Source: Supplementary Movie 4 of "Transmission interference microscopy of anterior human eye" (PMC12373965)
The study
The authors build a non-contact microscope that images the front of the living human eye in transmission. Near-infrared light (850 nm) is projected onto a small spot at the back of the eye, and the light scattered back illuminates the cornea from behind. They test which corneal and lens structures can be seen.

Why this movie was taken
It is part of the basic description of the anterior cornea in healthy volunteers. It is a sequence of en face images from the sub-basal nerve layer, just below the epithelium, where the paper describes nerves, basal cells and dendritic cells. There is no dye or label: grey levels come from interference between light diffracted by a structure and light passing straight through. Out-of-focus light is not fully rejected, so tear-film debris can occasionally appear as defocused shadows. Single panel; frame numbers are printed (0 to 29). The paper describes the acquisition as sub-second; the exact frame interval is not given. Scale bar 100 µm.

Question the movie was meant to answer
What can be seen in the sub-basal nerve layer of a living eye, and does its appearance change during a short acquisition?

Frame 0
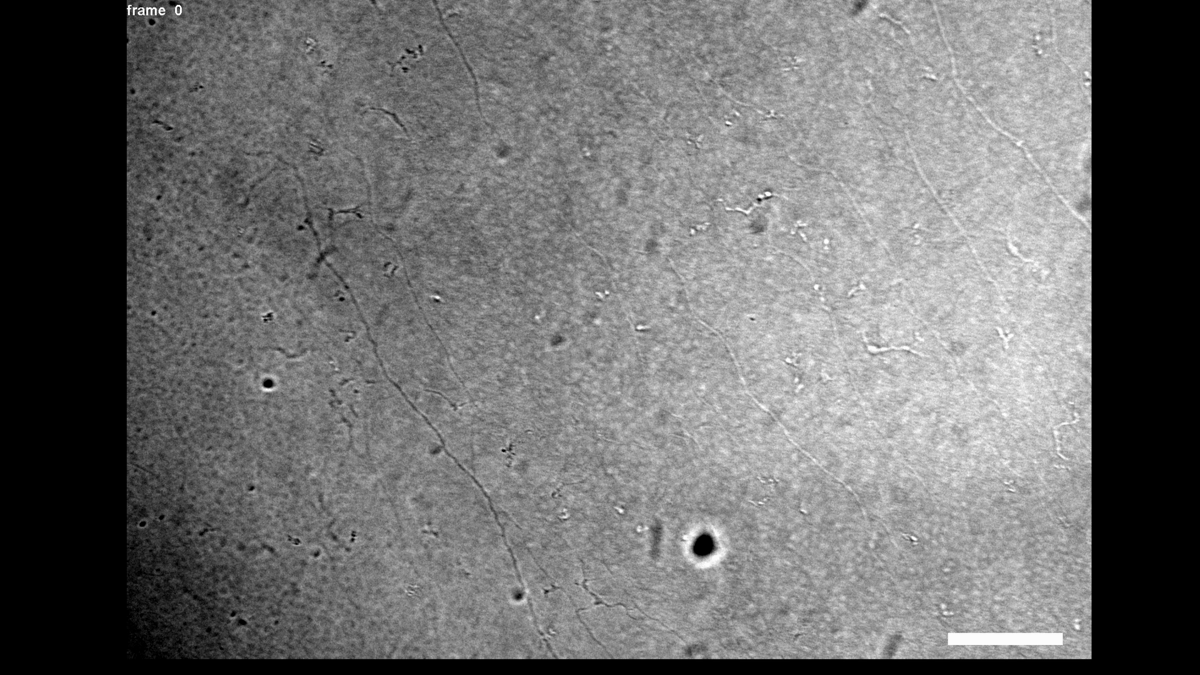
This is the sensory and immune layer at the base of the living corneal epithelium. In the known anatomy, trigeminal axons cross Bowman's layer and run beneath the basal cells as thin, roughly parallel bundles, sending terminals up into the epithelium that detect touch, cold and irritants and supply trophic factors. Resident dendritic cells sit among them and sample antigen, and basal cells divide to renew the epithelium above.

Here several long nerves run obliquely in a shared direction, some lightly beaded, with fainter, thinner fibres between them. Beaded swellings elsewhere often hold mitochondria and vesicles, but this frame cannot show their contents. Scattered among the nerves are probable dendritic cells: a few are elongated, with processes spanning roughly 50 µm, while many are small, with short or no visible arms. The small ones could be less mature dendritic cells, but time-lapse work now reads small, motile cells of this kind in human corneas as putative T cells [PMC13625527], so shape alone does not settle their type. The fine mosaic is probably basal epithelium. Nerves and cells appear dark on one side and bright on the other, most likely because interference contrast flips with depth, so this need not mean different cell types.

The sequence tests whether anything changes in under a second. The faster of these cells crawl at about 1 µm per minute [PMC9101330], so I would expect stable shapes; one frame cannot show motion.

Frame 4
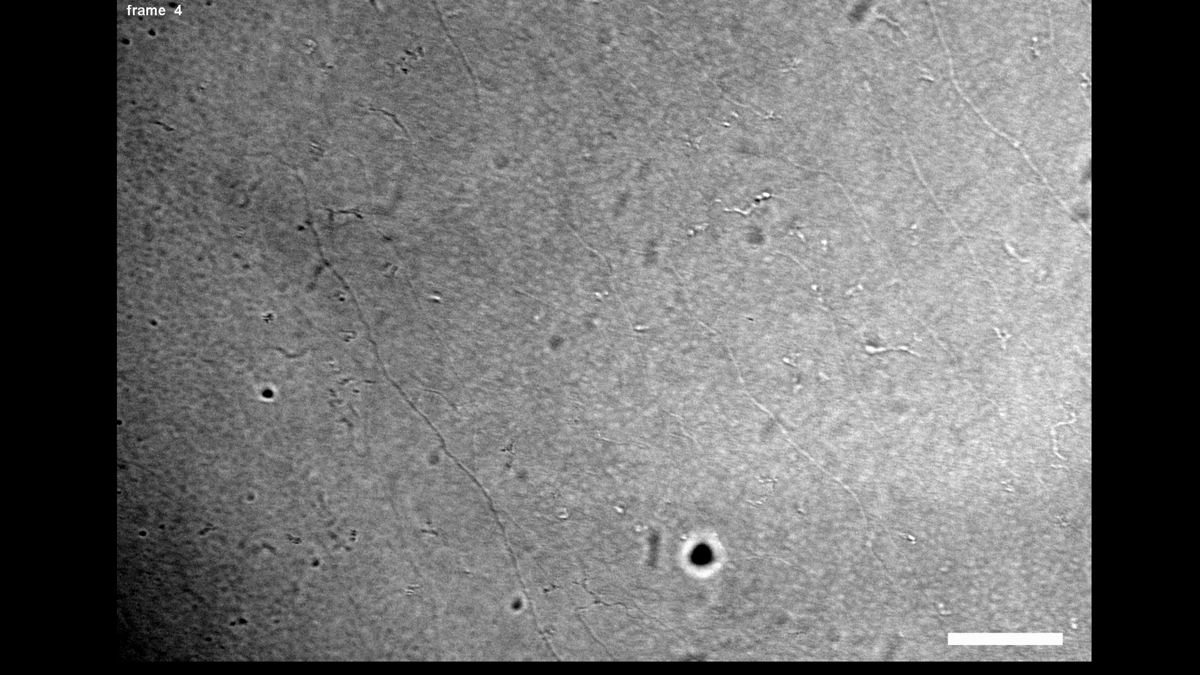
The nerves and dendritic cells hold their places while the tear film above them probably slides. Several dark, haloed spots, most likely out-of-focus tear-film debris, have moved together by roughly 8 to 9 µm past nerves and cells that keep their positions relative to one another, and they did so in similar steps from frame to frame. One comparable dark spot near the central nerves moved only 2 to 3 µm, so it may cling to the epithelial surface or lie deeper. In other work the tear film drifts over the cornea after a blink, carrying particles [PMC13315710]. Parallax is a weaker explanation: the epithelium is about 53 µm thick [PMC12301403], so shifting a layer on top of it this far would take a tilt near 10°, which should sweep the cornea out of view.

The dendritic cells show no crawling or arm extension: the elongated cell beside the nerves keeps its body and long process, as expected if its actin-driven reshaping takes minutes. Its short side arm and the thinnest nerves fade here, but the whole mosaic streaks in one direction, so eye movement during the exposure, perhaps with a slight depth change, explains this better than retraction or nerve loss.

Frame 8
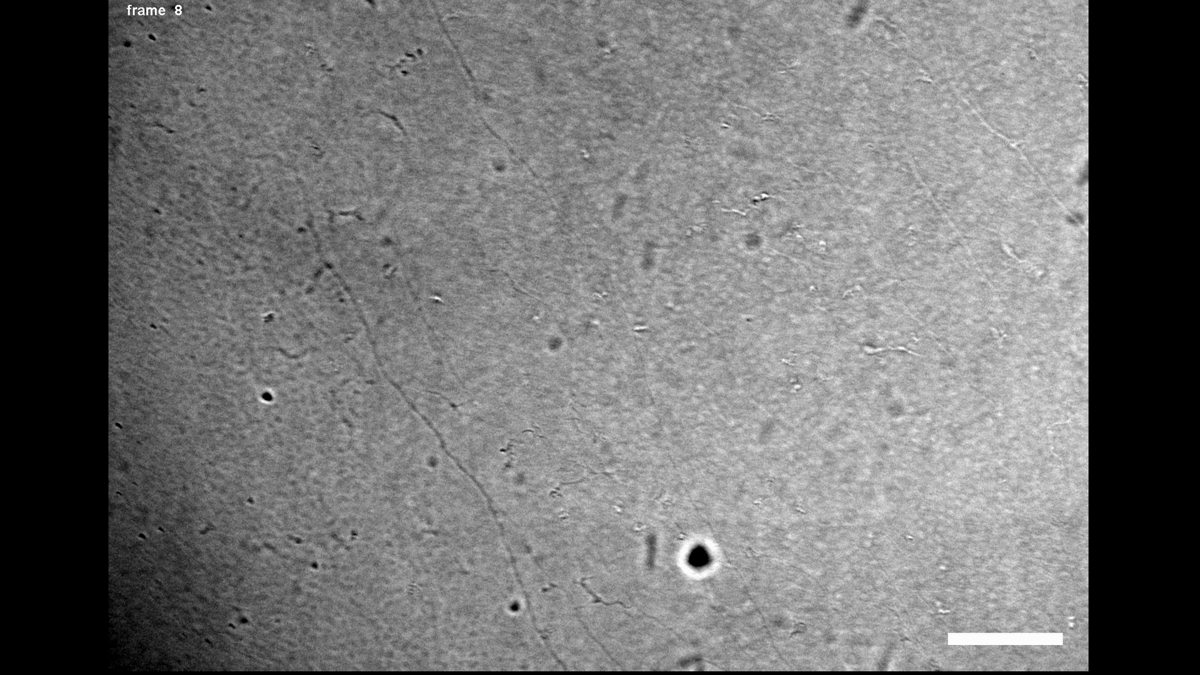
The nerves and dendritic cells keep their form while the living eye moves around them. The earlier fading is now settled: the side arms and thin fibres came back within a frame or two, sharper than before, alongside a clear basal-cell mosaic, so the cells had not retracted. The processes then blur selectively. First those lying across one motion direction soften, then the direction turns and the elongated dendritic cell keeps its long arm but loses its upright ones. This pattern fits eye motion during exposure, not actin remodelling.

Blur cannot explain everything. The central nerve stands out bright at frames 5 and 6 and has mostly vanished by frame 8, while the dark stretch farther up the same bundle extends further along its length. A small axial eye movement has probably slid the interference null along this tilted fibre, since blur can fade a nerve but not carry its dark stretch into a new segment.

The suspected tear debris slides back about 4 µm relative to the tissue by frame 6, then forward about 5 µm by frame 8. That reversal argues against steady flow; a tear layer that lags behind a moving eye is one guess.

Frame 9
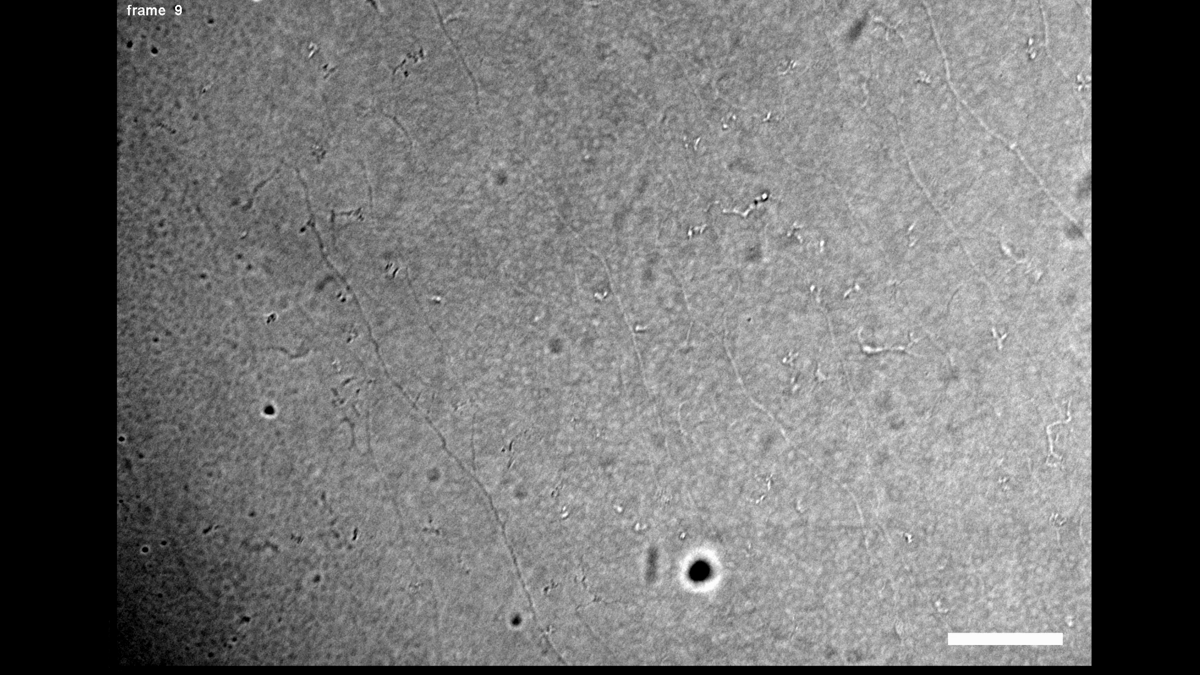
The nerves and dendritic cells are still intact, and much of what disappeared has returned within one frame. The lower stretch of the central nerve and a steep fibre beside it reappear bright, the elongated dendritic cell regains its upright arm, and another near the edge of the field shows a long upright process. Axons and actin-based arms could hardly regrow that fast. Meanwhile several fibres and arms lying closer to horizontal fade, including those of a branched cell at the lower end of the thick nerve. Motion blur has weakened and its axis has turned again with the eye, now sparing steep structures. Blur does not account for the central nerve alone: as its bright stretch returns, the dark stretch farther up the bundle shrinks, as expected if a slight depth change moved the null back along the fibre.

The suspected tear debris jumps about 10 µm relative to the tissue, nearly together across the field, after smaller steps before. Parallax from eye rotation would need roughly 10° between two frames, yet the tissue hardly leaves its place, so abrupt slip of the tear film over the epithelium is more likely than rotation or steady flow.

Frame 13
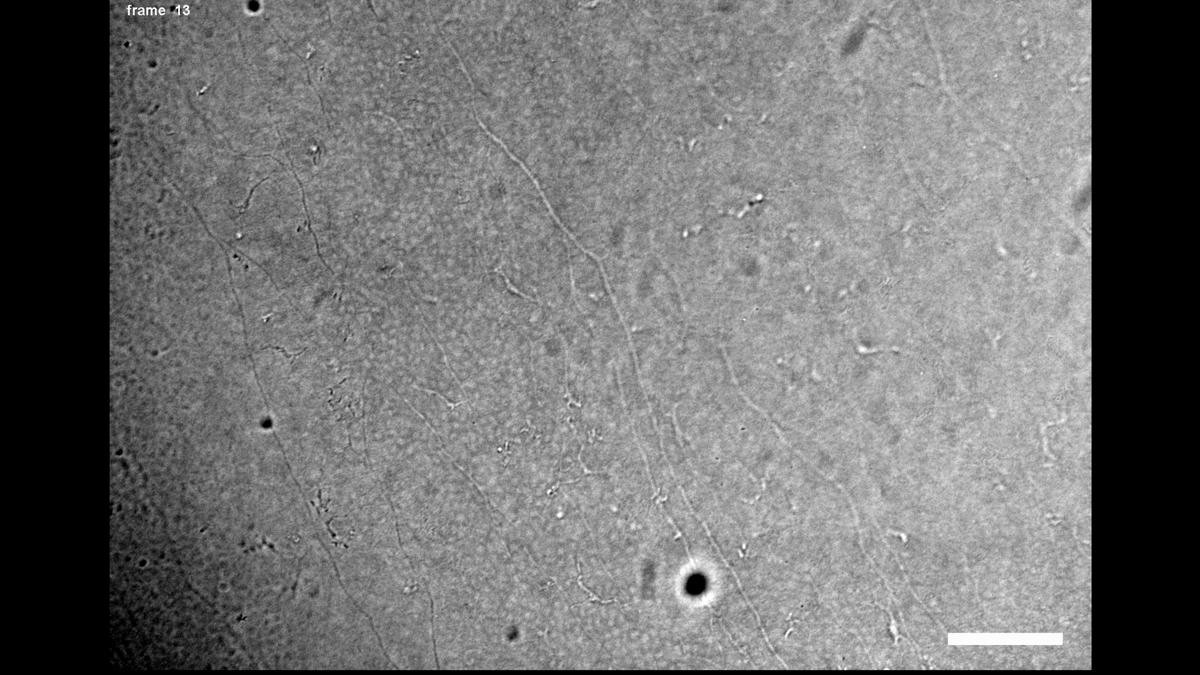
The nerve plexus has not grown; the eye has probably moved slightly along its axis, so a deeper slice of the curved cornea is now in focus. Within one frame the central nerve becomes a long, continuous bright bundle with parallel branches, and branched dendritic cells appear beside it, far too fast for axon extension or cell arrival. The surface debris blurs and its halos widen, which places the shift away from the surface. By the next frame the best-focused zone has moved across the tissue: nerves on one flank sharpen, while those around the elongated dendritic cell fade along with the basal mosaic. There the plane may have dipped toward acellular Bowman's layer. That cell's body stays put as its fine arms fade.

The thick nerve that was dark throughout is now dark above, lost midway and faintly bright below. This extends the interference-null reading to a second nerve: one tilted section can show a single axon bundle in both signs.

The suspected debris slides about 6 µm in the first step and about 3 µm per frame after that, together, as a drifting tear layer would.

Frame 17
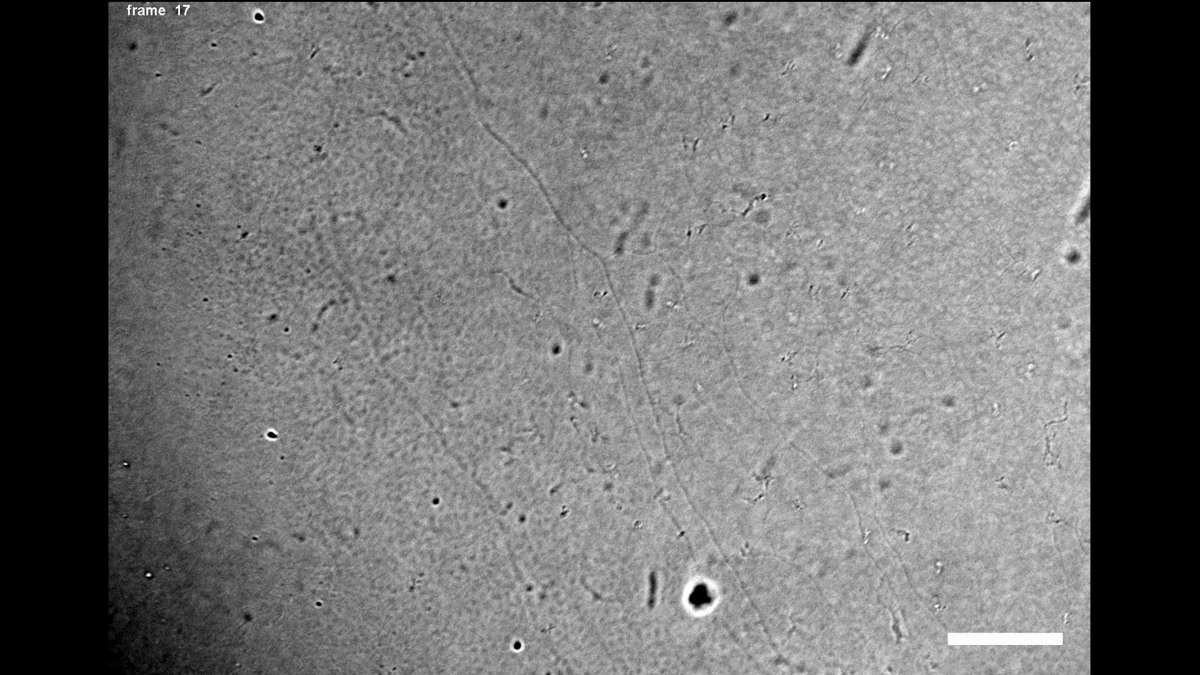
The optical section has probably shifted toward the eye's surface, passing up through the nerve plexus into the basal epithelium, while the tissue itself stays unchanged. The central nerve is bright at first, nearly vanishes along most of its length at frame 15, then returns dark one frame later on the same path. An axon bundle could not be lost and rebuilt that fast, so this strongly supports an interference null. Dendritic cells also change contrast in place: the elongated cell briefly shows its side arms again, then becomes a thin, darker outline.

On the flank around that cell, blank before and probably Bowman's layer, a mosaic of bright basal cells emerges under sharp, bright nerves at frame 16. At frame 17 those nerves drop out as well, probably as their own null arrives. On the opposite flank, the thick nerve and branched dendritic cells fade into basal cells that now have dark centres, as expected if the section there is already above them. The suspected debris grows sharper, with smaller halos, supporting its place in the overlying tear film. It still drifts together at about 3 µm per frame, so the tear layer is probably still sliding.

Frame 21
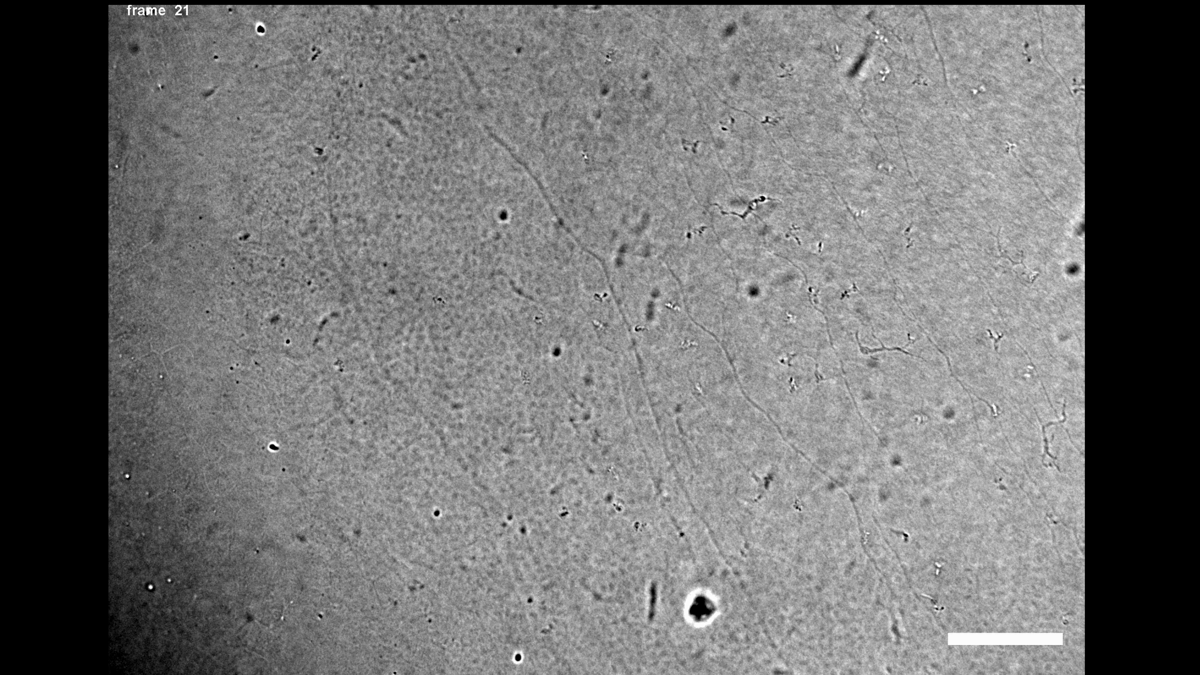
The nerve plexus and its dendritic cells are unchanged, and the section has probably moved a little further toward the epithelium. In one step after frame 17, long beaded nerves and branched dendritic cells return on the flank around the elongated cell, where they had been bright until frame 16, and now they are dark. The same axons and cell arms have therefore passed from bright through a null to dark along fixed paths, as a section rising through the plexus would show. At the same time basal cells with dark centres spread over the centre and the opposite flank. The fine central branches and the thick lower nerve sink into that mosaic, while the central trunk stays visible as a broader dark line.

Steep and oblique fibres then dim in turn for a frame each before both return, matching the earlier motion blur. The dendritic cell with a long horizontal arm and short upright ones finishes with essentially the outline it regained at the start. Its reappearance is therefore optical, with no visible crawling or retraction. The suspected tear debris moves together by about 10 µm relative to the tissue, continuing its slow drift.

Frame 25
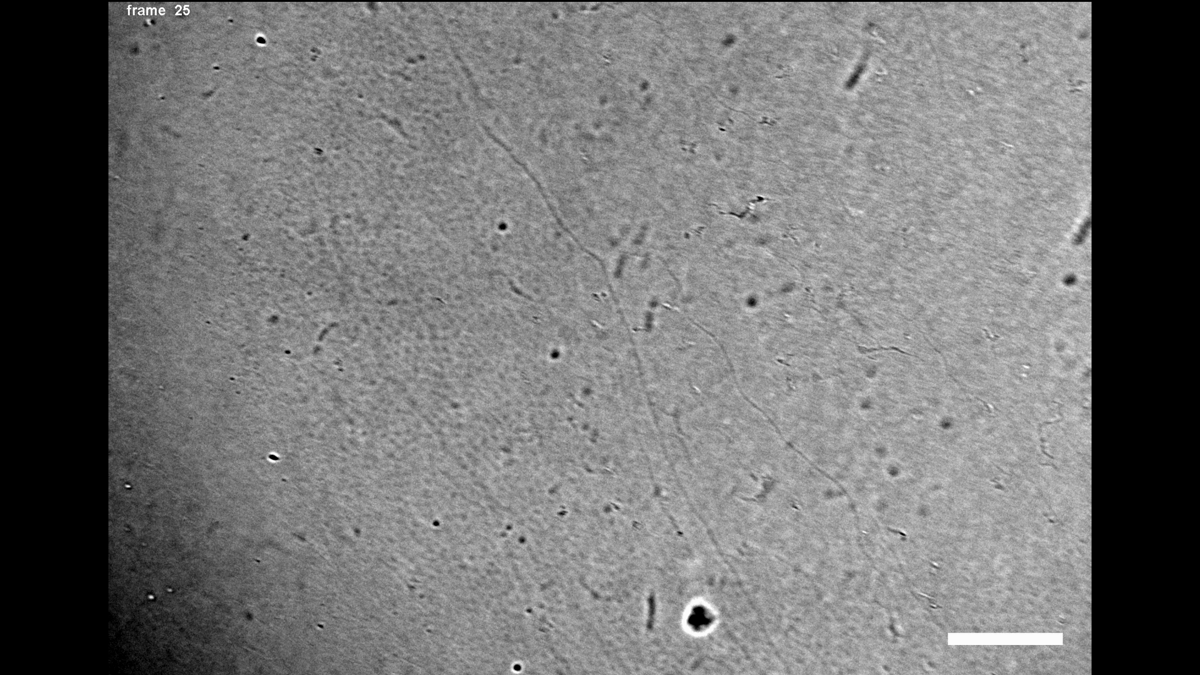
The plexus and its dendritic cells stay in place while the optical section probably dips and then partly returns as the eye moves. Over the first two frames the central nerve regains its parallel branches, and a fibre emerges through the dark-centred basal mosaic beside it. On the opposite flank, nerves and the dendritic cell with the long horizontal arm dissolve into bright grain. A tilted section moving deeper would do both: it brings the central branches back toward focus and returns the flank's fibres from dark contrast to their null. The grain is probably the basal cells just above, seen bright-centred from this depth.

In the last two frames the mosaic streaks at a shallow angle. The dendritic cell's horizontal arm returns along its old path without its upright ones, and the steep cell near the edge breaks into faint segments. Motion blur explains this selective loss better than actin retraction. The suspected tear debris drifts together by about 9 µm relative to the tissue, at a similar pace to before.

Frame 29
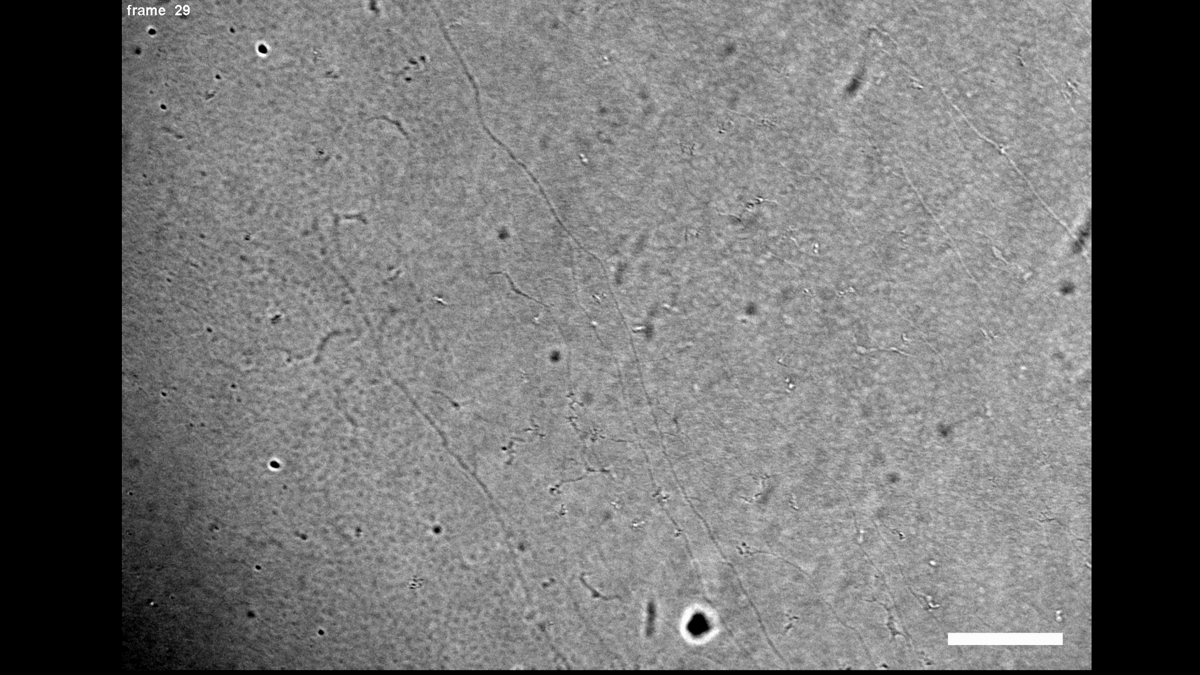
The plexus and its dendritic cells end the sequence anatomically unchanged, although the final frame samples them at a different depth. After brief dimming, the oblique flank nerve and the upright arms of dendritic cells recover by frame 28. In the last step, the central nerve narrows to a crisp line and its parallel branches strengthen, another long nerve emerges from the basal mosaic beside it, and branched dendritic cells appear. One curved cell gains visible processes around a stationary body, too quickly for actin-driven extension.

On the opposite flank, the oblique nerve vanishes and the cell with the horizontal arm pales, while fibres near the edge appear bright within a mosaic of bright cells. A deeper, tilted section would explain both flanks, and the mosaic supports inverted-contrast basal cells as the source of the grain. Some of the suspected tear debris also blurs, as expected if focus moves away from the surface. It drifts together by about 6 µm over the interval, slower than before, which fits a tear layer that is settling.

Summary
The corneal plexus works as a sensory and immune layer. In known anatomy, trigeminal axons run as bundles beneath the basal epithelium and supply its terminals, while resident dendritic cells sample antigen among them.

Here nerves and probable dendritic cells keep their routes and positions from frame 0 to 29. Thin arms and fibres fade and return within a frame or two, notably at frames 7–9, as the eye's motion blurs structures lying across its direction. Depth adds a second kind of change. At frames 10–14 a deeper section shows the central nerve bright with its parallel branches; at frame 15 it nearly vanishes, and from frame 16 the same path is dark. Nerves and dendritic cells on one flank follow at frames 16–18, bright, then lost, then dark, and central basal cells change from bright to dark centres. At frame 29 the section is deeper again. Small axial eye movements, shifting a tilted section through basal cells, plexus and probably Bowman's layer, explain this best.

Probable tear debris drifts together past the tissue by roughly 65 µm over the movie, with one brief reversal at frames 4–6 and one jump of about 10 µm at frame 9. I saw no convincing axon growth, cell crawling or arm remodelling.

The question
The movie answers clearly what can be seen: long and branching nerves, thin beaded fibres, basal-cell mosaic, and small and branched cells that are probably immune, identified by shape alone. Frames 0, 13, 21 and 29 show these best.

Appearance does change. Nerves vanish, return or reverse contrast, but recovery along unchanged paths points to focus, interference and motion blur. The movie therefore answers only partly whether the biology changes. Large rearrangements are unlikely, but small arm movements could hide in the blur. Even the faster corneal immune cells move about 1 µm per minute [PMC9101330], well under a tenth of a micrometre in a sub-second acquisition, so stillness here is expected. Absence in one frame does not mean a nerve or cell process is missing.

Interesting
First, most debris moves as one sheet, with elongated shadows keeping their orientation, while one similar spot near the central nerve shifts only about 10 µm. A tear or lipid layer sliding over the epithelium is the likeliest cause; the slow spot may cling to the epithelial surface or lie deeper. Parallax is unlikely to explain the sheet: across an epithelium about 53 µm thick [PMC12301403], 65 µm would need tens of degrees of rotation. I am confident of the shared movement, less of its driver. Imaging at timed intervals after blinks while tracking gaze would test it.

Second, branched cells lie close to the central nerve and its branches at frames 13 and 29, suggesting possible neuro-immune contact, which is described in mouse cornea [PMC5090364]. Chance overlap is plausible, so confidence is low. Depth stacks with spatial statistics, plus nerve and CD45 or HLA-DR labelling in donor corneas, could test it.

Third, compact cells and cells with long processes share one small area. They may differ in maturation, the compact ones may be T cells [PMC13625527], or they may be cut above or below their arms. I am fairly sure of the variety, not of identities. Focus series would test the geometry; repeat imaging every few minutes would separate motile T cells from more sessile dendritic cells.

